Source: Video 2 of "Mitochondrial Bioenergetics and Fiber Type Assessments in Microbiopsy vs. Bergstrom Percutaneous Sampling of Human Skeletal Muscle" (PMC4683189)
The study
The authors take vastus lateralis samples from healthy volunteers with two needles (14 gauge microbiopsy and larger Bergstrom), separate them into fiber bundles, permeabilize these with saponin, and compare mitochondrial assays with or without blebbistatin, a myosin II ATPase inhibitor.

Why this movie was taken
It is one of four films of bundle shape after ADP is added, covering both needles with and without blebbistatin. From the text and file order, this one is a Bergstrom bundle with blebbistatin; the file has no caption or label, so the needle type is inferred. The pale bundle lies in MiR05 buffer at 33–37°C with 2 mM ADP, 5 mM pyruvate and 2 mM malate. It was filmed in colour with a phone camera, single panel, no stain or fluorescent marker. Each video is stated to cover 4 min; playback may be sped up. No scale bar or clock.

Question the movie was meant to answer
Does the shape or size of the fiber bundle change after ADP is added in the presence of blebbistatin, and if so, how?

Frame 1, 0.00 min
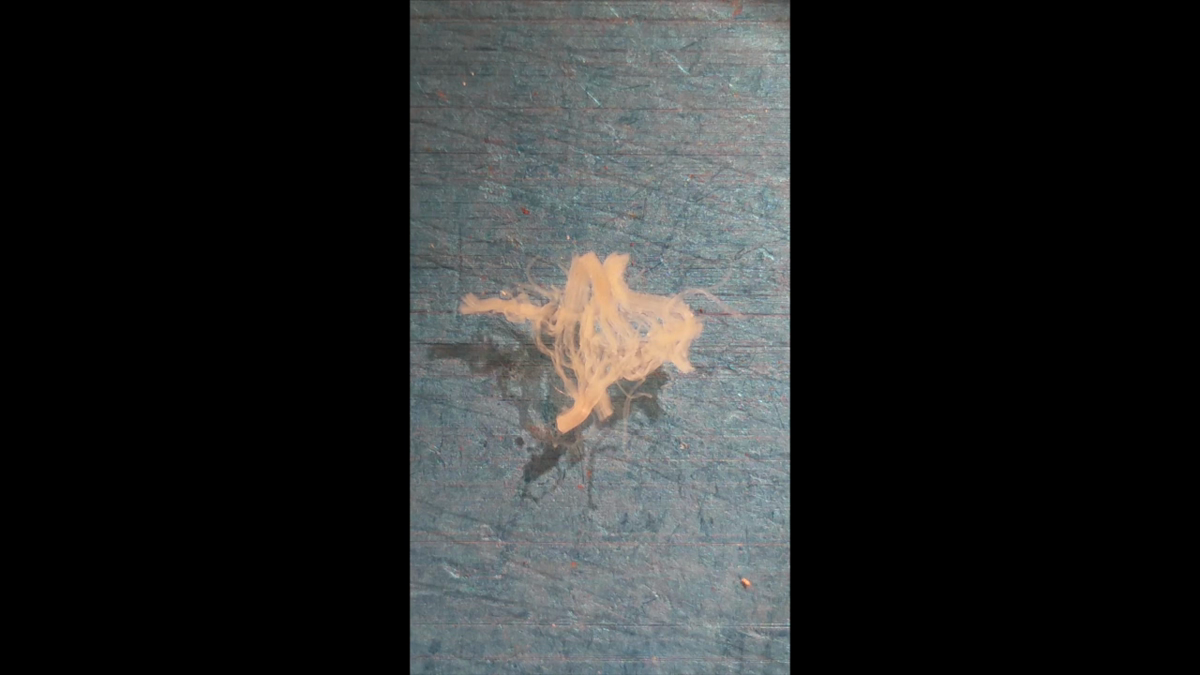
This is a bundle of dead-end but still working muscle machinery: human vastus lateralis fibers, teased apart and treated with saponin, which strips cholesterol-rich sarcolemma while largely sparing mitochondria and leaving the myofibrils in place. ADP, pyruvate and malate can therefore diffuse straight in. Pyruvate and malate supply NADH to complex I, and ADP lets ATP synthase run, so respiration speeds up. The same nucleotides reach myosin. In intact muscle, calcium uncovers actin sites and ATP-driven cross-bridges shorten the sarcomeres; MiR05 contains EGTA, yet in other studies ADP made permeabilized fibers contract at 37°C, probably because ADP-bound heads hold actin strongly and help switch on the thin filament, with newly made ATP fuelling cycling. Blebbistatin should block this by trapping myosin with ADP and phosphate, weakly bound to actin. The test is whether the bundle keeps its shape.

At the start the bundle looks slack and well separated. Fibers splay between blunter, intact ends where they remain joined, with open gaps between them, and loose single fibers curve freely into the buffer, so no strong contraction has drawn them together. Its pallor fits washed-out myoglobin. Sarcomere length, respiration and whether ADP has already arrived cannot be seen here.

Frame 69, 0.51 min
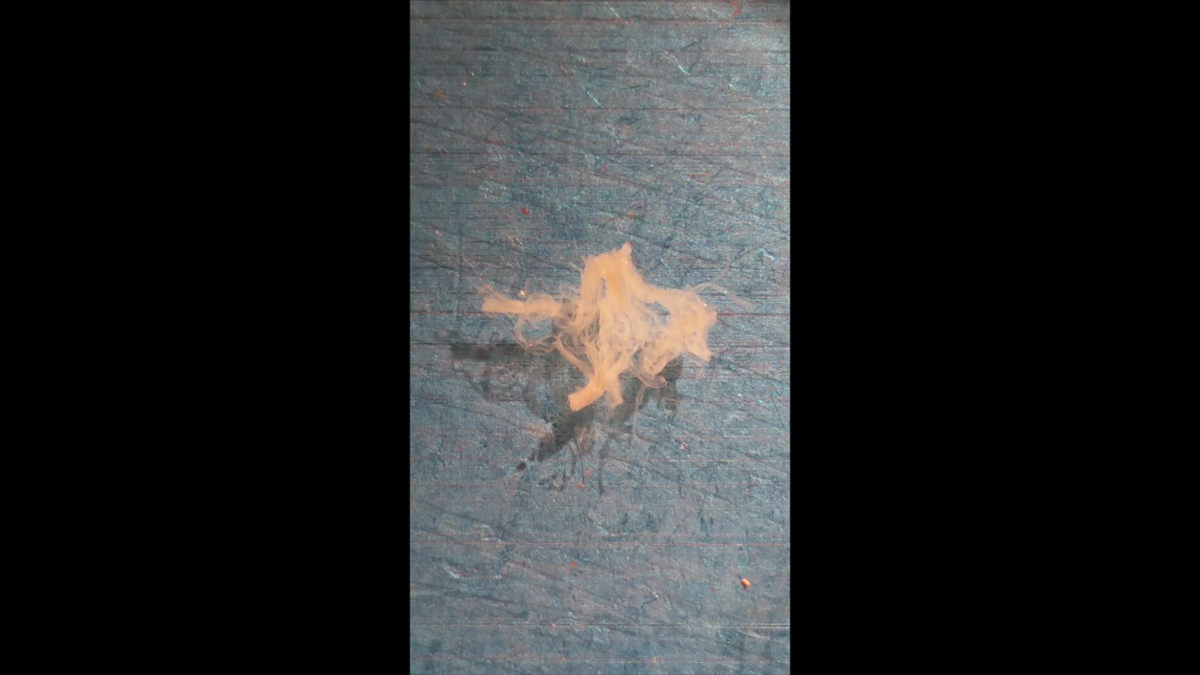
ADP probably reaches the myofibrils in this interval: a pipette releases liquid over the bundle at about 0.07 min and is gone by 0.11 min, so the opening shape is best read as the pre-ADP baseline. The liquid first carries the whole bundle sideways.

One strand of the bundle then shortens modestly, without the bundle collapsing. The distance from the upper lobes to the larger lower cut end falls by 8 to 12%, the lobes close together, and thin fibers beside the side arm bow into loops. The shortening is slow at first and fastest between about 0.22 and 0.33 min, after the refractive swirls have faded, then levels off. The distance to the smaller cut end and the overall width fall by only about 4%, and gaps between fibers persist.

A delayed onset along one strand is easier to explain by cross-bridges in incompletely inhibited fibers, as ADP diffuses in, than by the initial push of liquid; less active neighbours would buckle as their attachments approach. Slower residual flow, or the strand folding or tilting, could still do it. The early plateau and surviving splay argue against strong, sustained contraction, as expected if blebbistatin holds most myosin in weak actin-binding states.

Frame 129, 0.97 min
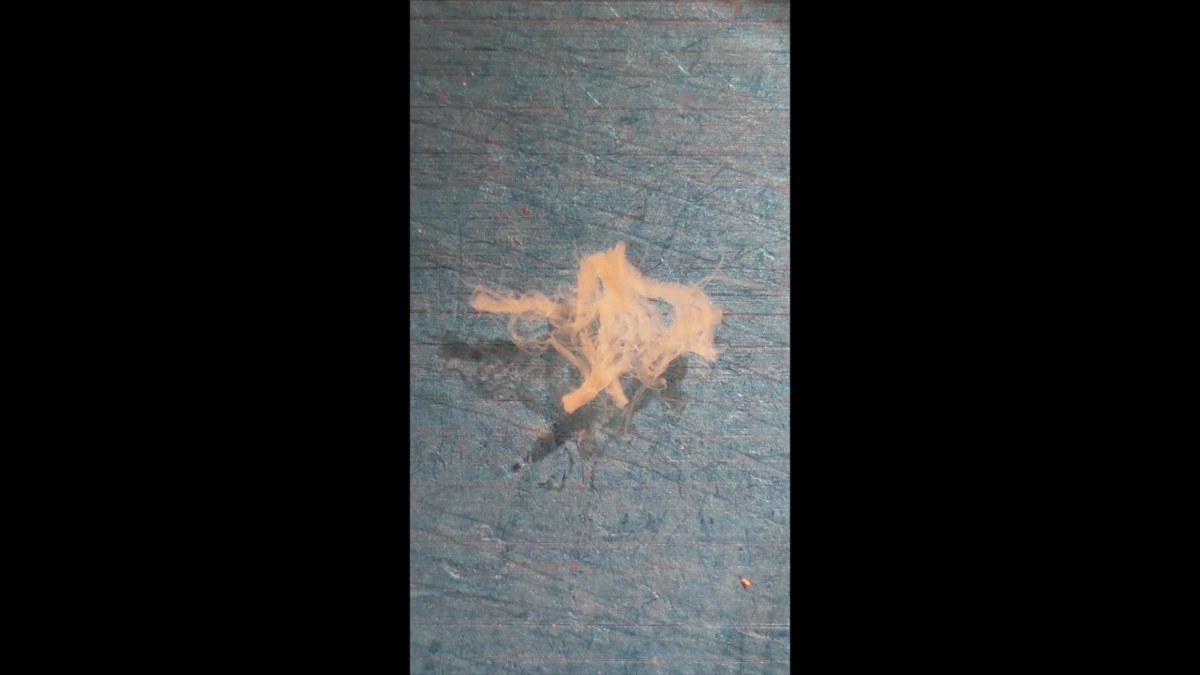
The bundle now opens outward instead of shortening. Over this interval, probably with ADP around the myofibrils, the side arm and the opposite lobe move slowly and steadily apart, widening the outline by roughly 7%. The two lower cut ends also splay, the gap inside the opposite lobe opens, and the distance from the upper lobes to the lower ends no longer falls but rises by about 1%, so only a small part of the early shortening is regained. The thick segments change little, and the thin fibers under the side arm stay looped.

Cross-bridge shortening should draw joined fibers together and thicken them, so any early contraction has stopped. More likely, blebbistatin keeps most heads from generating force, and the passive fibers spread elastically or drift in residual flow. A slight tilt or rise of the floating bundle could add to the apparent widening. A brief early contraction followed by slow relaxation would fit this sequence too. Shape cannot show whether the mitochondria are using the ADP.

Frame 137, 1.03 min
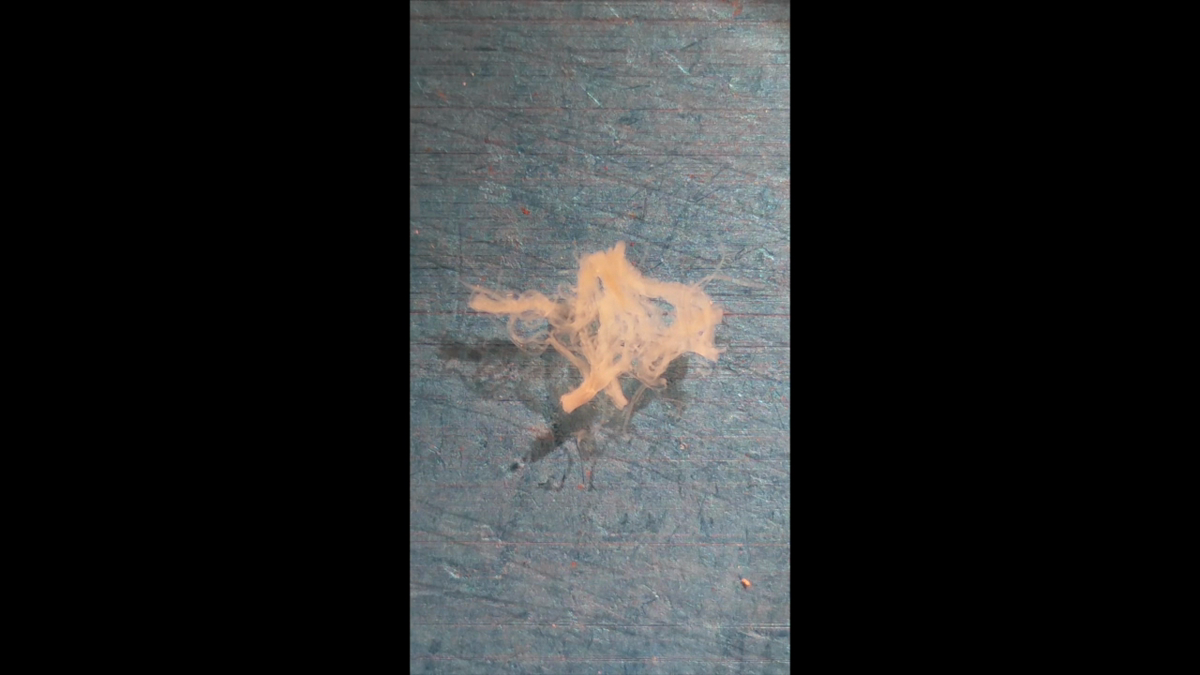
The bundle stays relaxed over these few seconds, with no sign of shortening. The side arm and the lower cut end creep outward by about one percent of the bundle's width or less, barely measurable but in the same direction as the slow spreading before. Thick segments keep their calibre, the gap in the opposite lobe stays open, and the looped fibers under the side arm neither tighten nor straighten.

Active cross-bridges pulling on joined fibers would be expected to draw the arms inward and close these gaps. The held shape is therefore what blebbistatin should produce if most myosin heads stay weakly bound to actin while ADP is present. The residual creep is probably passive, from elastic recoil or settling flow. The shape cannot exclude small sarcomere-level tension, nor, without an untreated bundle beside it, prove that blebbistatin is the cause. It also gives no reading of respiration.

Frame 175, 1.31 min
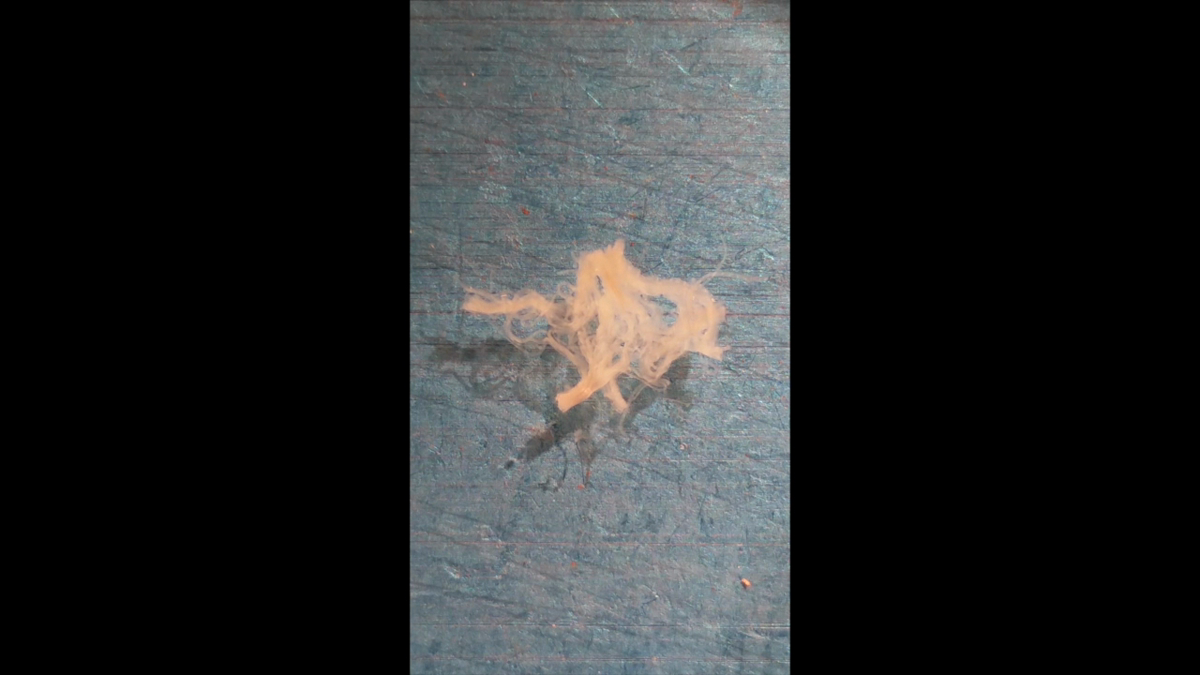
The bundle keeps relaxing outward, at a slow and steady pace, with no phase of shortening. The side arm and the larger lower cut end both move away from the core while the opposite lobe moves out much less, so the outline widens by about 3 to 4%. The smaller cut end swings down and away from its neighbour, and the span from the upper lobes rises by about 2% to the larger end and nearly 4% to the smaller one. The side arm's shadow travels with it by a similar amount, which makes a real sideways shift more likely than the tilt or rise suggested earlier.

Thick segments keep their calibre, and the fibers looped below the side arm remain slack. Spreading without thinning suggests that whole segments are pivoting about their joined regions, although part of the lengthening could be early-shortened fibers letting go. Probably the elastic recoil of passive fibers, or weak residual flow, drives this. Blebbistatin-inhibited myosin would offer little opposing force, although slack fibers could hide small length changes, and mitochondrial activity remains invisible.

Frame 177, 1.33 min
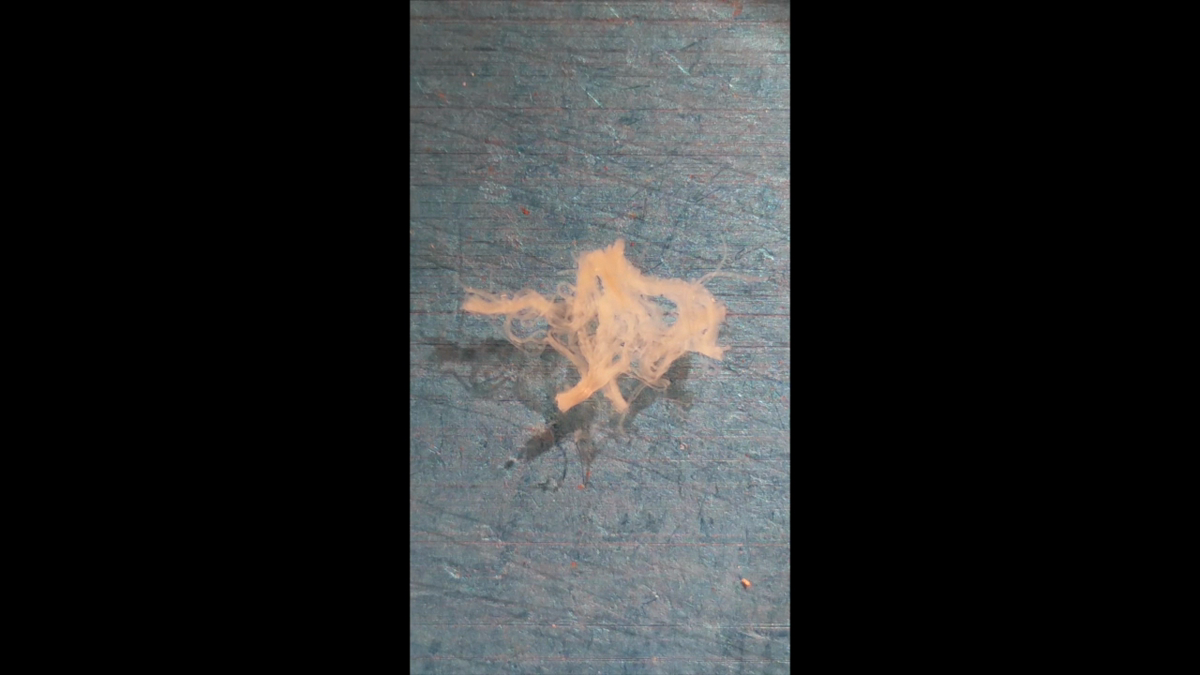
The bundle does not visibly change over this interval of about a second. The side arm, opposite lobe and both lower cut ends keep their places, the gap in the lobe stays open, and the fibers looped beneath the side arm remain slack.

The stillness rules out a visible twitch or abrupt shortening of the joined fibers, which fits myosin held mostly in weak actin-binding states by blebbistatin. It adds little beyond that. At the pace of the earlier spreading, the arms would move only a few tenths of a percent of the bundle's width in this time, too little to see, so the slow, probably passive recoil may be continuing or may have stopped. Small sarcomere-level tension, or mitochondria using the ADP, would leave the outline just as still.

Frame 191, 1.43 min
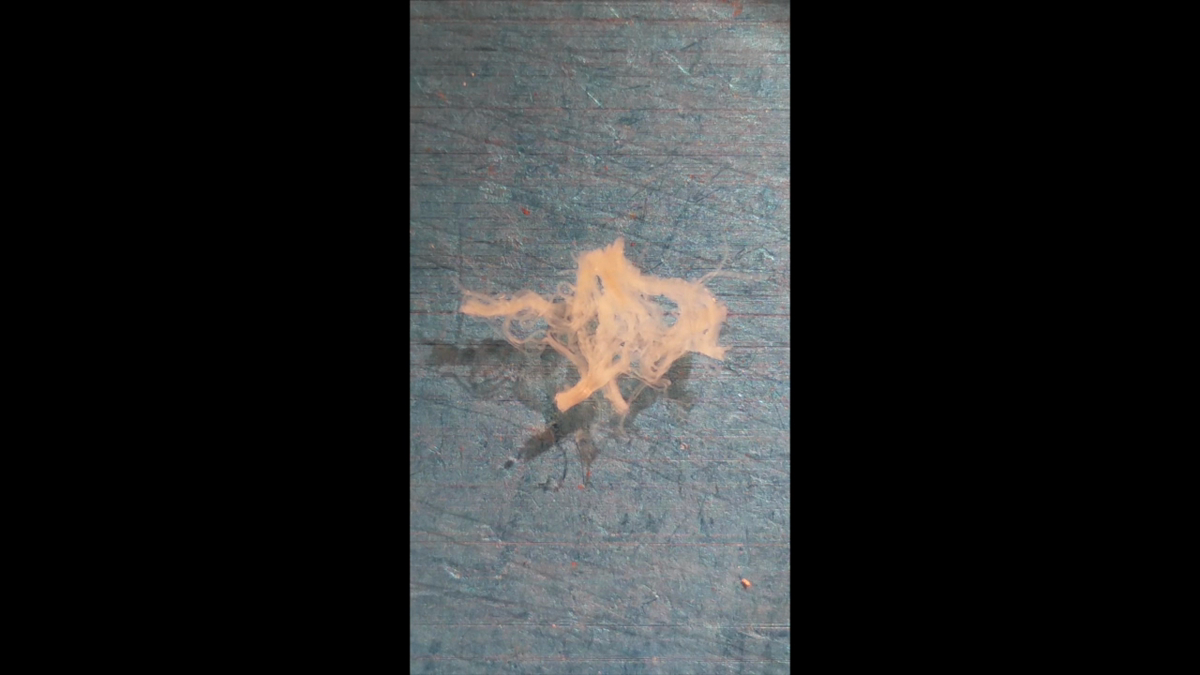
The bundle stays relaxed and probably continues its slow outward creep. Over about six seconds the side arm shifts outward by roughly one percent of the bundle's width at most, close to the limit of what can be measured. The opposite lobe, upper lobes and lower cut ends essentially hold their places. This favours the earlier stillness having been too brief to show the creep, rather than the creep having stopped.

The thick segments keep their calibre, the gap in the lobe stays open, and the fibers below the side arm remain looped. Shortening sarcomeres would be expected to pull the free arm toward the core, so the shift again points to the arm pivoting passively at its joined end, through elastic recoil or residual flow. That agrees with blebbistatin keeping most myosin from generating force, but a freely floating arm carries little load, so weak tension within individual fibers could still go unseen.

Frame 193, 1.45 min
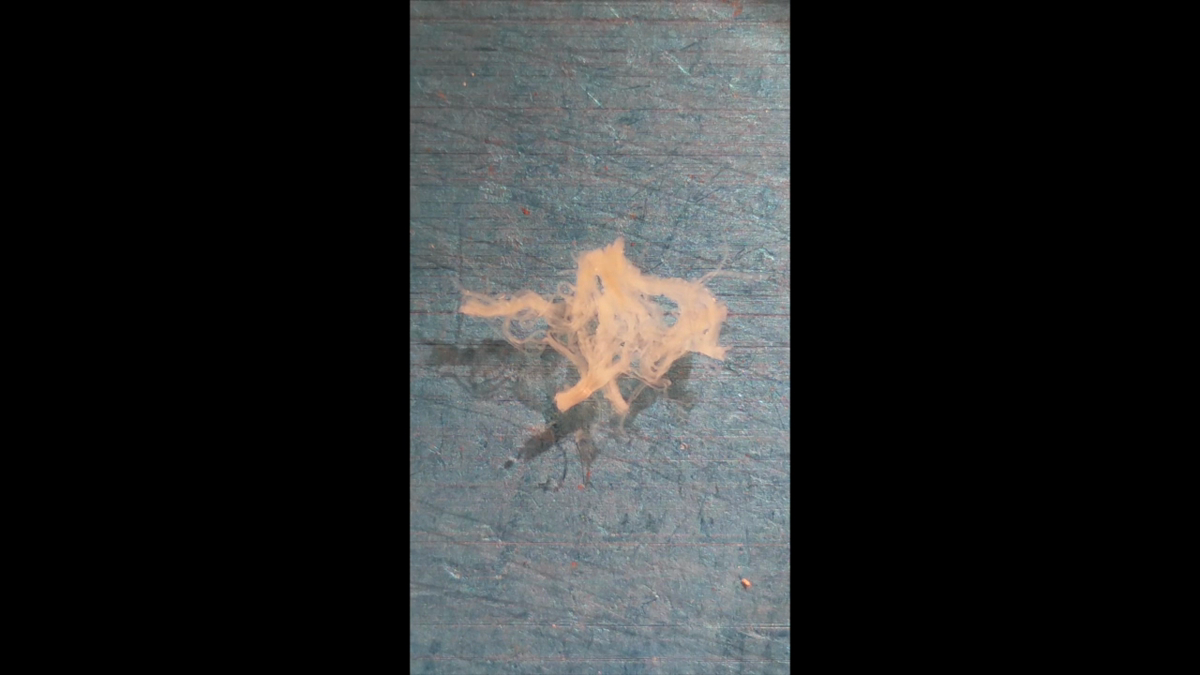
The bundle holds its shape over this second or so. The side arm, upper lobes, opposite lobe and both lower cut ends keep their positions, the gap in the lobe stays open, and the fibers below the side arm neither tighten nor straighten.

The joined fibers therefore show no twitch or sudden shortening, again consistent with blebbistatin keeping most myosin from generating force while ADP is probably present. The interval is too short to say whether the slow, probably passive spreading has stopped, because at its earlier pace it would move the side arm by less than can be resolved here. Weak tension inside slack fibers, or mitochondria turning ADP into ATP, would leave the outline equally still.

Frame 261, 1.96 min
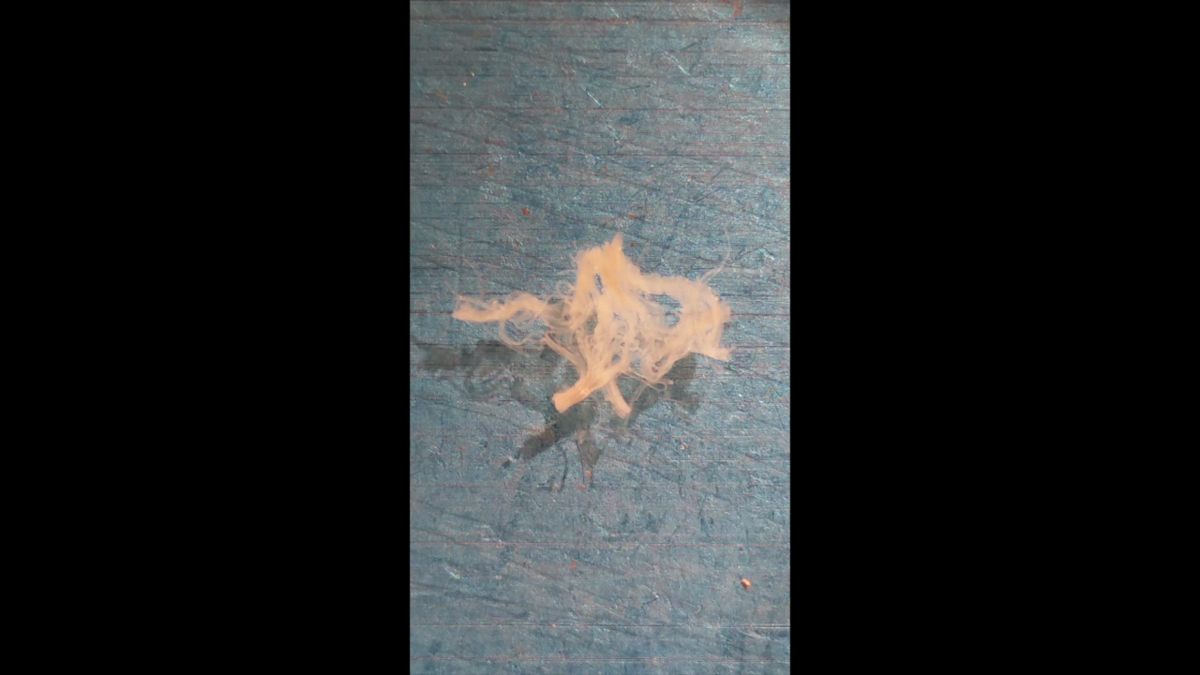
The bundle keeps opening outward, so the short still intervals before this were pauses in measurement rather than an end to the spreading. The side arm swings out and slightly toward the lower ends, while the opposite lobe moves out much less, widening the outline by about 4%. The lower cut ends separate further, and the span from the upper lobes to those ends rises by perhaps 2%. Most of the arm's movement comes early in the interval, which suggests the bundle is settling.

Shortening sarcomeres would draw joined fibers together and thicken them; instead the segments keep their calibre and the fibers below the arm stay looped. A decelerating pivot is what passive elastic recoil in viscous buffer, or fading flow, would probably produce once blebbistatin removes most cross-bridge force. Swelling of the permeabilized myofilament lattice should thicken the segments, so it is a less likely main cause. A slight rise of the whole bundle toward the camera could still add to the apparent enlargement.

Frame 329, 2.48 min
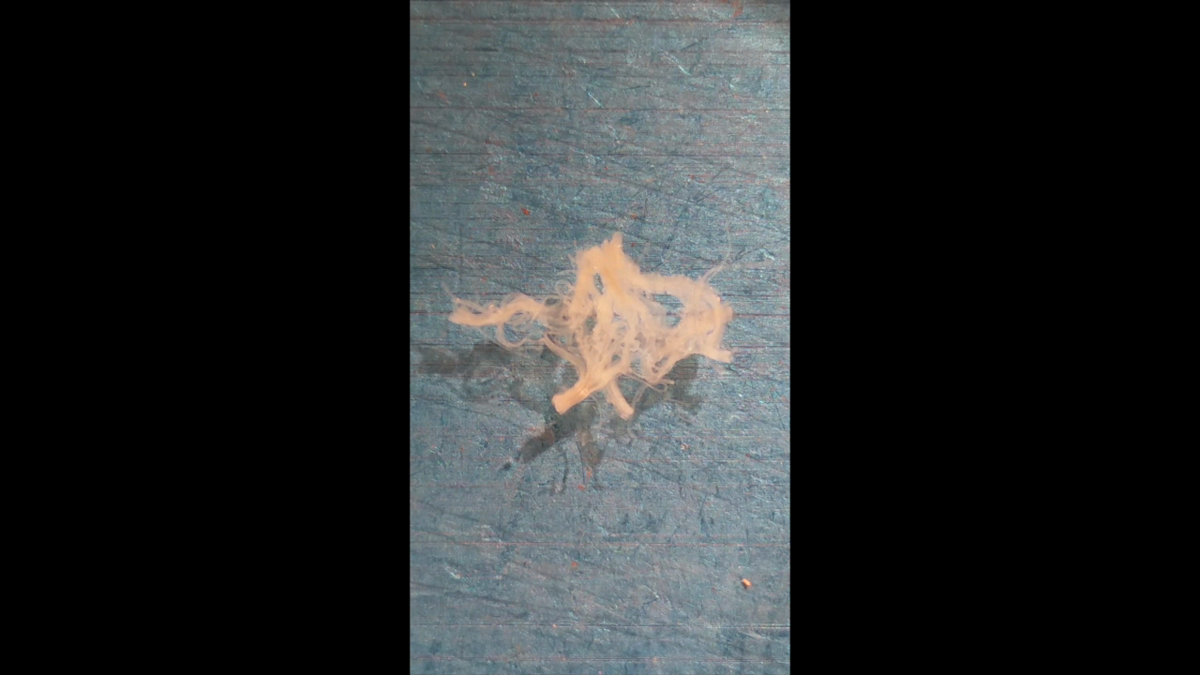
The bundle keeps relaxing outward, at roughly half its earlier rate. The side arm creeps out and slightly toward the lower ends, and the opposite lobe moves out by less, so the outline widens by about 2%. The smaller lower cut end swings slightly away from the larger one, which nearly holds its place, widening the gap between them. The span from the upper lobes to the lower ends rises gradually by 1 to 2%.

The movement is gradual, with no reversal, and the segments keep their calibre while the fibers below the arm stay looped. The slowing of the arms fits passive segments approaching a slack rest shape as elastic recoil or residual flow runs down. Continued myosin force should instead gather the joined fibers as ADP use proceeds. Blebbistatin therefore probably still restrains most cross-bridges about two minutes in, although shape cannot tell whether ATP is being made or whether individual sarcomeres hold weak tension.

